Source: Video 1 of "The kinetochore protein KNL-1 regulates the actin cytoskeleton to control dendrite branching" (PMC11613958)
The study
The authors ask what KNL-1, a protein known from chromosome segregation, does in the non-dividing, highly branched PVD mechanosensory neuron of living C. elegans larvae. In one assay they force KNL-1 to the PVD plasma membrane with a myristoylation motif (MYR) and look at the cell's membrane and actin.

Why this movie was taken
It is the control for that assay. The neuron expresses MYR::TagBFP, the membrane tether without KNL-1; Video 2 is the counterpart with MYR::KNL-1::TagBFP. Only the plasma membrane marker mNeonGreen::PH is shown, in what looks like an intensity colour scale (dark/purple low, yellow/white high; not stated in the paper). The view is the PVD cell body and nearby processes in an anaesthetised late L2 larva; orientation is not given. Single panel; each frame is a maximum projection of 5 planes 0.75 µm apart, spinning disk confocal, 1 frame per min, 1 h in total (61 frames). Scale bar 5 µm.

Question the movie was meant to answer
How do the shape and membrane of the PVD cell body and nearby processes behave over an hour when only the control tether is present?

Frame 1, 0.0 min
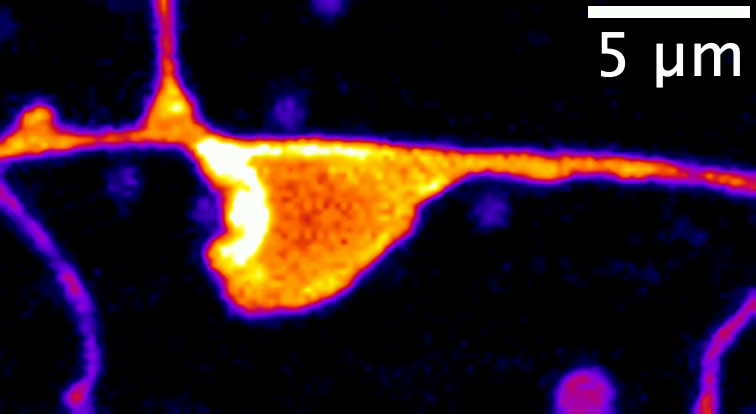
The PVD neuron is a non-dividing mechanosensory cell lying beside the worm's epidermis. Its cell body gives off long primary dendrites, from which higher-order branches grow toward the body-wall muscle during larval life, and a single axon that joins the ventral nerve cord (PMC6605669). Such a cell keeps its shape through the balance of cortical actin, microtubules, membrane supply and adhesion to its surroundings. PH domains of this kind generally bind phosphoinositides in the plasma membrane, so mNeonGreen::PH outlines the cell but does not report actin directly. The study asks whether KNL-1 at the membrane alters this surface; here the tether carries no KNL-1, so the movie gives the baseline.

At the start the neuron is intact. Its smooth, wedge-shaped soma tapers into a primary dendrite on one side and joins a process on the other, where a branch rises from a broad triangular base and a short stub farther along is probably a nascent branch. One flank of the soma carries a small bulge and, centred about 0.8 to 1 µm inside the edge, a dense crescent of marker next to the dimmer cell centre. The centre probably holds the nucleus, so the crescent may be internal membrane packed between nucleus and flank, although folded or steep plasma membrane summed in projection could look the same. The soma shows no long filopodia or large protrusions. The fainter neurites nearby cannot be assigned from this frame.

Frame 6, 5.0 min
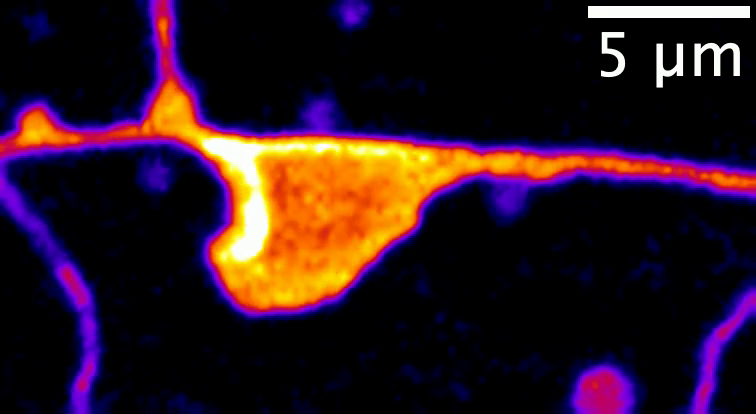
The PVD neuron holds its form: the soma stays wedge-shaped, its edge sends out no filopodia or blebs, and the branch with its triangular base stays in place. The small stub becomes more conical but does not lengthen, so it shows no net outgrowth yet.

The soma changes only modestly, at the flank with dense marker. The crescent narrows, mostly within the first minute or two, and the indentation above the bulge becomes smoother. Probably the cortex and any folded membrane there are adjusting slightly, though a faint spot overlapping that flank at first may have blurred its outline. In one thin neurite nearby, a swelling shifts and fades and the shaft straightens a little, which suggests local membrane redistribution or slackening.

The faint round bodies drift together by roughly 0.5 to 1 µm while the neurites stay beside the soma. They therefore probably belong to another tissue, perhaps as autofluorescent granules, that slides slightly relative to the neuron.

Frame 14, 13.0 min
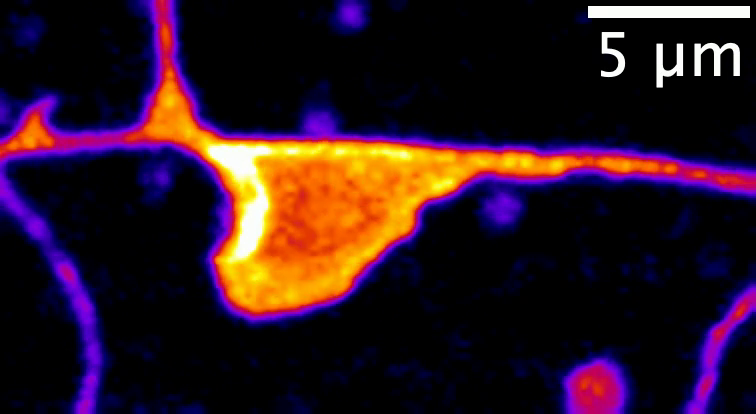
The PVD neuron's main change is at the stub on the process, which puts out a fine protrusion. The stub narrows while keeping its height, starts to lean by 10 min, and by 11 min carries a thin, hooked tip that reaches about 0.8 µm toward the soma from the centre of the base. The tip is longest at 11 to 12 min; by 13 min it has drawn back a little and straightened, while the base stays broad. In PVD dendrites at the next larval stage, actin-rich swellings appear 1 to 2 min before filopodia sprout from them, and only some of these filopodia become branches (PMC8290545). The stub and its tip fit that sequence, though here the swelling stood for at least 10 min before anything sprouted. Local actin assembly probably pushes the membrane out; the PH marker cannot show that.

The soma remodels only slightly. Its flank bulge flattens, passing through a small pointed corner at 12 min, and the opposite edge becomes a little more scalloped, consistent with minor cortical adjustment. It sends out no long protrusions, and the established branch keeps its place. The control tether therefore leaves the soma stable while still permitting localised outgrowth on a neurite.

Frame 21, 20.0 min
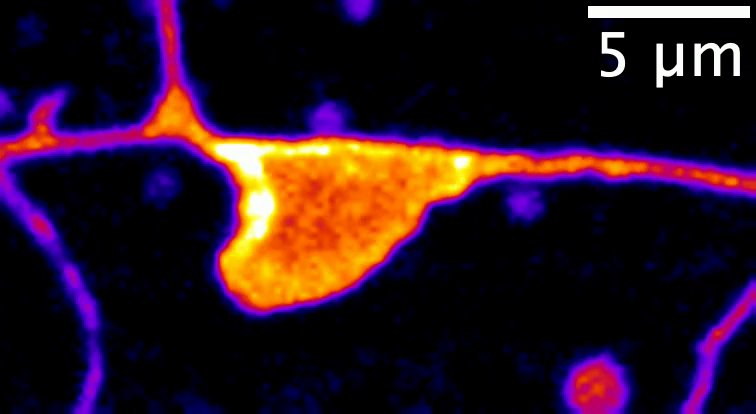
The PVD soma is redistributing marker-rich membrane within a stable outline. The dense crescent inside its flank holds through 16 min, then looks narrower and breaks up by 19 to 20 min, leaving a short patch separate from the dense upper corner. The change is modest, because the crescent's area relative to the rest of the soma falls by only about a tenth while the whole neuron dims slightly; membrane there may be spreading or moving, or may be tilting in projection. From 18 to 20 min a marker-rich spot appears successively farther along the soma's upper edge, ending at the taper into the opposite neurite. If this is one object, it travels about 2 µm per minute, perhaps as a membrane carrier or ruffle, but one-minute sampling cannot prove its identity.

The outgrowth keeps nearly the same height through 19 min while it dims and its base narrows and loses marker. At 20 min it extends again, still leaning toward the soma, to about 1.5 µm along its length. The swelling is therefore probably being emptied as the outgrowth becomes a slender filopodium. The soma still makes no protrusions.

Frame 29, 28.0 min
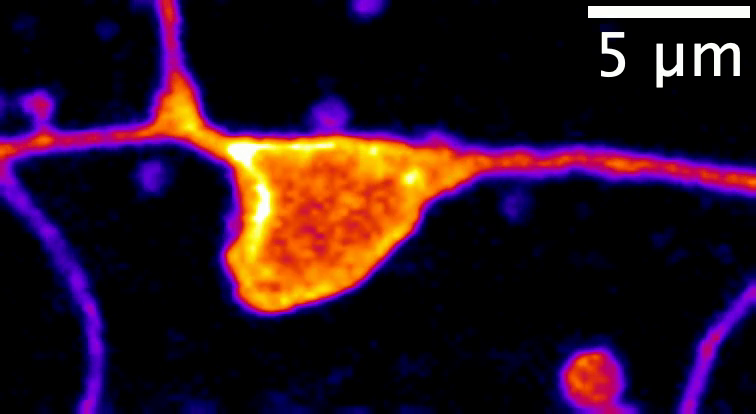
The outgrowth on the process slims and then retracts rather than elongating. Its swollen base collapses by 21 min, but the tip keeps its lean toward the soma and its height of about 1 µm until 23 to 24 min. It then shrinks to an upright peg of 0.8 to 0.9 µm at 25 to 27 min. At 28 min it ends in a small knob leaning away from the soma, opposite to its earlier lean. This favours an exploratory, filopodium-like protrusion over a committed branch, probably reflecting alternating actin assembly and disassembly. The knob appears in only one frame, so it could be new membrane at the tip or a passing body overlapping it.

The soma's dense crescent becomes a thin line by 23 min and stays thin, at about two thirds of its starting area even relative to the somewhat dimmer soma, so the loss of dense signal continues rather than reversing. The flank bulge draws in and becomes more angular, suggesting slow cortical adjustment. The marker-rich spot at the taper peaks at 21 min and is gone by 23 min, with no visible passage into the neurite. A low, faint bump appears outside the upper edge near the taper from 21 to 22 min and brightens; it could be a small bleb or one of the neighbouring round bodies arriving. The soma still sends out no long protrusions, and the established branch remains stable.

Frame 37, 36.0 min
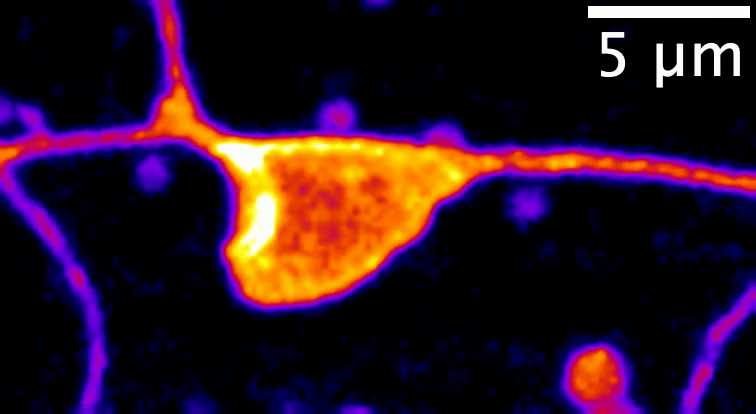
The nascent outgrowth re-extends, now away from the soma. The knob seen at 28 min becomes a side arm at 29 min, which lengthens to roughly 1 µm and runs nearly parallel to the process at 31 to 33 min. The knob was therefore probably the start of new growth, not a passing body. By 35 to 36 min the arm is shorter and fainter, and the stalk leans away from the soma. Extending, retracting and switching direction within minutes fits an exploratory filopodium, probably driven by actin turnover; no stable branch has formed.

In the soma, the dense crescent regains area from 31 min and condenses into a shorter, thicker patch by 35 to 36 min, consistent with local accumulation or rearrangement of membrane just inside the flank. A faint body beside that flank is clear from 30 to 34 min and gone by 36 min. It emerges when the other faint round bodies have slid toward that side, as a similar one did at 14 to 17 min, so it is probably a neighbouring body uncovered from behind the soma rather than a bleb. Marker-rich spots near the opposite taper brighten at 33 min, then fade, suggesting transient membrane clustering without evident export. The soma and established branch otherwise hold their form.

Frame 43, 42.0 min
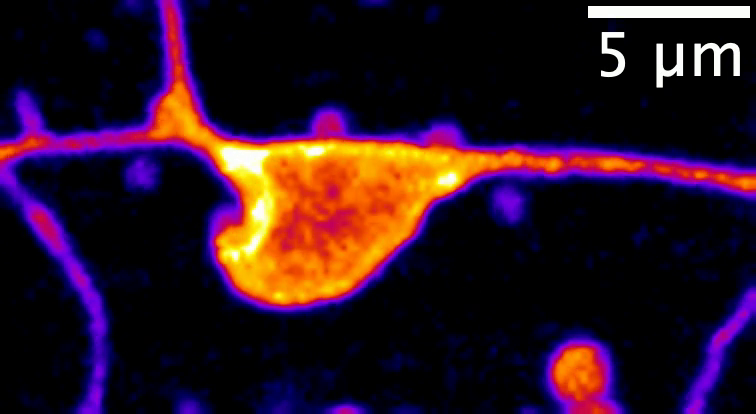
The PVD soma is reshaping its flank, its clearest cortical change so far. The lower flank forms a small corner by 38 min, and from 41 to 42 min it becomes a blunt lobe, under 1 µm long, that points toward the process and leaves a notch above it. A fainter body sits in the notch and rounds off the lobe's outline; it comes into view as the neighbouring round bodies slide to that side, so only the brighter lobe belongs to the soma. The dense patch thins into a curved band, still well inside the notch, and its total area barely changes, nor does the soma's. The cell therefore probably rearranges its contour and inner membrane through local cortical tension, actin or pressure from a neighbour; the frames do not show stored membrane being used up. Elsewhere the soma keeps its outline.

The nascent outgrowth loses its side arm: its tip rounds into a hook at 38 to 39 min, shortens to an upright peg by 40 min, then re-extends as a straight stalk of about 1.3 µm at 42 min. Repeated resetting still favours exploration over a committed branch. Membrane at the opposite taper clusters again at 41 min and is weaker at 42 min.

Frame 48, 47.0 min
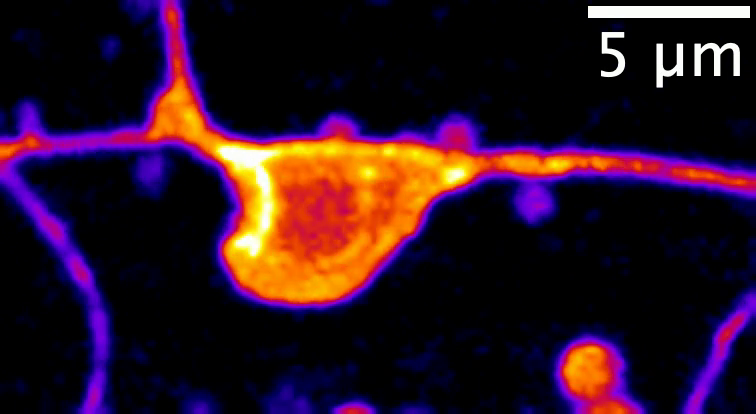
The nascent outgrowth makes its tallest upright extension so far and then withdraws. Its straight stalk reaches about 1.7 µm at 43 min, leaning slightly away from the soma, then shortens at roughly 0.2 µm per minute to about 0.8 µm at 47 min. A rise within a minute or so and a steadier retraction again fit an exploratory filopodium that found no stabilising contact, though neither actin nor adhesion is visible here.

The PVD soma is meanwhile withdrawing the small flank lobe it made around 41 to 42 min. The notch above the lobe opens from 44 min as the tip draws in, and by 46 to 47 min only a blunt corner remains. The dense crescent persists inside the flank and sharpens into a thin, continuous band with little change in area, so lobe withdrawal is not matched by a clear gain of dense membrane. Local cortical contraction, relaxing pressure or a neighbour pressing on the flank could draw the lobe in.

The spot at the opposite taper is strong at 42, 45 and 47 min but weak between, always at nearly the same place. The taper therefore seems to be a site where membrane repeatedly clusters, or a small fold that moves in and out of the imaged planes. The soma still sends out no long protrusions, and the established branch holds.

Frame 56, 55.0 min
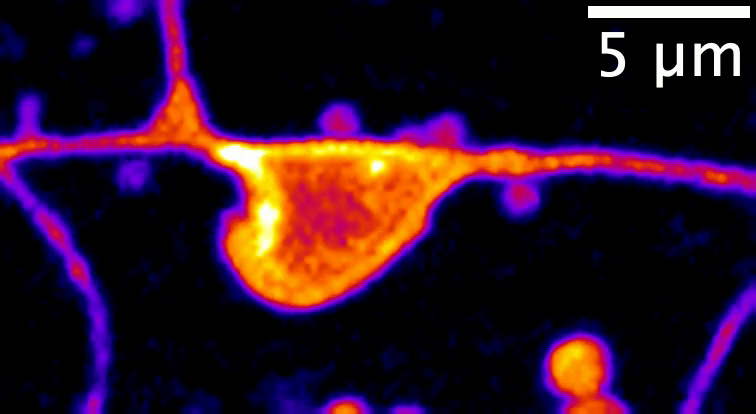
The nascent outgrowth keeps exploring. It shortens to about 0.6 µm at 49 min, re-extends by 50 to 52 min, and at 53 min throws out a curled arm that arches away from the soma, about 2 µm along its path. The arm is gone a minute later, and an upright stalk of about 1.1 µm stands at 55 min. A faint body nearby may add to the end of the curl, but the arch is continuous with the stalk. Such a brief, sideways extension is typical of a filopodium rather than a stabilised branch.

The PVD soma is reshaping the same flank again. Its corner stays blunt and angular through 52 min, then rounds out at 54 min. By 55 min it forms a small lobe whose shoulder leaves a notch above, much like the one withdrawn earlier. This return suggests a pliable patch of cortex, probably where tension or membrane attachment fluctuates or a neighbour presses. The dense crescent shortens and thickens by 48 min and persists as an uneven band inside the flank, with no sustained gain or loss.

At the opposite taper, the marker-rich spot fades by 51 min and does not return by 55 min. The round bodies along the soma's upper edge, including the one that first showed as a low bump near the taper, shift back and forth together with the other round bodies while the established branch does not share the motion. They are therefore probably neighbouring structures, not blebs. The soma sends out no long protrusions.

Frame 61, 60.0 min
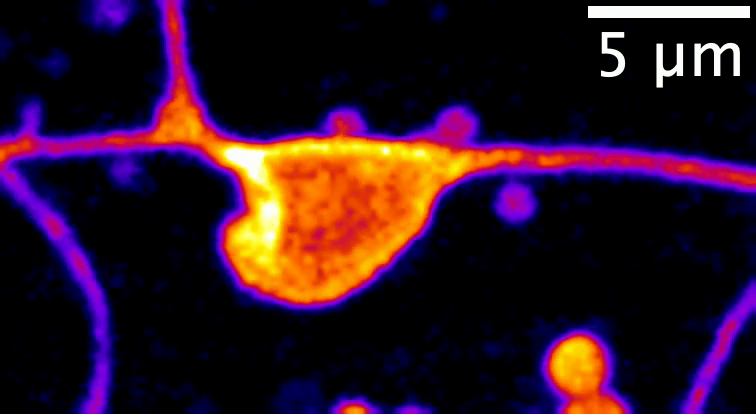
The PVD soma ends the hour holding its form, with its pliable flank still flexing. The small lobe and the notch above it persist from 55 to 59 min, then the lobe becomes more angular and its lower side flattens at 60 min. The dense crescent stays inside the notch and marker rises in the lobe, consistent with local rearrangement of membrane, while the crescent's total area hardly changes. The soma's dim centre, probably where the nucleus lies, brightens slightly by 60 min together with the rest of the soma; its surface has probably shifted within the imaged planes, so this need not mean added membrane.

A compact, marker-rich spot beneath the soma's upper edge is sharp at 55 min, becomes diffuse and is lost by 60 min, perhaps a small fold or internal membrane compartment. The nascent outgrowth shortens at 57 min, regains a knobbed tip at 58 min and ends as a thin peg, without net growth.

Over the hour, the control tether accompanies small, largely reversible membrane changes and local neurite exploration, but no long soma protrusions; the established branch holds.

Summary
The PVD neuron keeps a long-lived shape while small parts of its surface remain mobile, presumably through cortical actin, adhesion and local membrane supply. mNeonGreen::PH reports only the membrane. The wedge-shaped soma, with a projected area of about 30 µm² that varies by only a few percent, its two processes and the established branch with its triangular base persist from 0 to 60 min.

The soma's most active region is one flank, where a dense membrane crescent lies about 0.8 µm inside a pliable edge. The initial bulge flattens by 13 min. A small lobe forms around 41 to 42 min, withdraws by 47 min and returns by 55 to 60 min. The crescent thins to about two thirds of its starting area by 23 to 28 min, recovers much of that by 36 min and then changes little, so it does not shrink when the lobe grows.

On the neighbouring process, a broad stub grows a hooked tip toward the soma by 11 min and loses its swollen base by about 21 min. It shortens to a peg by 25 to 27 min and extends a side arm away from the soma at 29 to 33 min. It then rises to about 1.7 µm at 43 min, falls back by 47 to 49 min, throws a brief curled arm at 53 min and ends as a thin peg. This behaviour resembles the swellings and exploratory filopodia described on PVD dendrites at the next larval stage (PMC8290545), probably driven by actin turnover.

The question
With the control tether alone, the PVD soma stays essentially stable and makes no long filopodia or persistent large protrusions. Its changes are small, mostly confined to one flank and largely reversible: compare 0, 36, 47 and 60 min, with the lobe at 41 to 42 and 55 to 60 min. Nearby neurites keep their course, while one short outgrowth explores without net extension (0, 12, 27, 43, 53 and 60 min).

The movie answers the descriptive question clearly for this cell and these imaged planes. The counterpart MYR::KNL-1 neuron looks very different, with an enlarged, lobed soma that repeatedly puts out filopodia from its surface, so the quiet soma here is a meaningful baseline. The wider question is answered only partly: one neuron per condition cannot show typical variation, and the marker does not show actin.

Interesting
First, the soma repeatedly deforms beside its dense crescent. Because the crescent lies inside the edge, next to a dim centre that is probably the nucleus, it may be internal membrane such as endoplasmic reticulum or Golgi; PVD somas contain a nuclear envelope and a tubular reticulum network (PMC6362286). It could also be a fold serving as a reserve, or a surface pressed by a neighbouring cell, although its steady area during lobe growth gives the reserve idea no support. The recurrence is clear; its cause is uncertain. Electron microscopy, organelle markers, and actin and epidermal markers imaged in 3D would separate these.

Second, the outgrowth switches direction and loses its broad base, becoming a slender peg. It may be a failed branch whose membrane returned to the process. I am confident of the remodelling, but not of its fate. Faster imaging with an actin reporter, longer follow-up and reduced DMA-1 signalling would test this.

Third, round bodies around the neuron brighten steadily over the hour, the large one below the soma more than twofold in display level, while the neuron itself dims slightly. They shift back and forth together, independently of the established branch, so they probably belong to a neighbouring tissue; one of them is the faint body that comes and goes at the active flank. Bodies beside the MYR::KNL-1 neuron brighten too, so this does not depend on lacking KNL-1, and the steady rise in both makes a chance focus change less likely. They could be autofluorescent granules, or compartments collecting neuron-derived membrane; the epidermis is known to engulf vesicles shed by touch neurons (PMC10023159). The brightening is clear, the identity unknown. Unlabelled animals and epidermal or lysosomal markers would identify them.

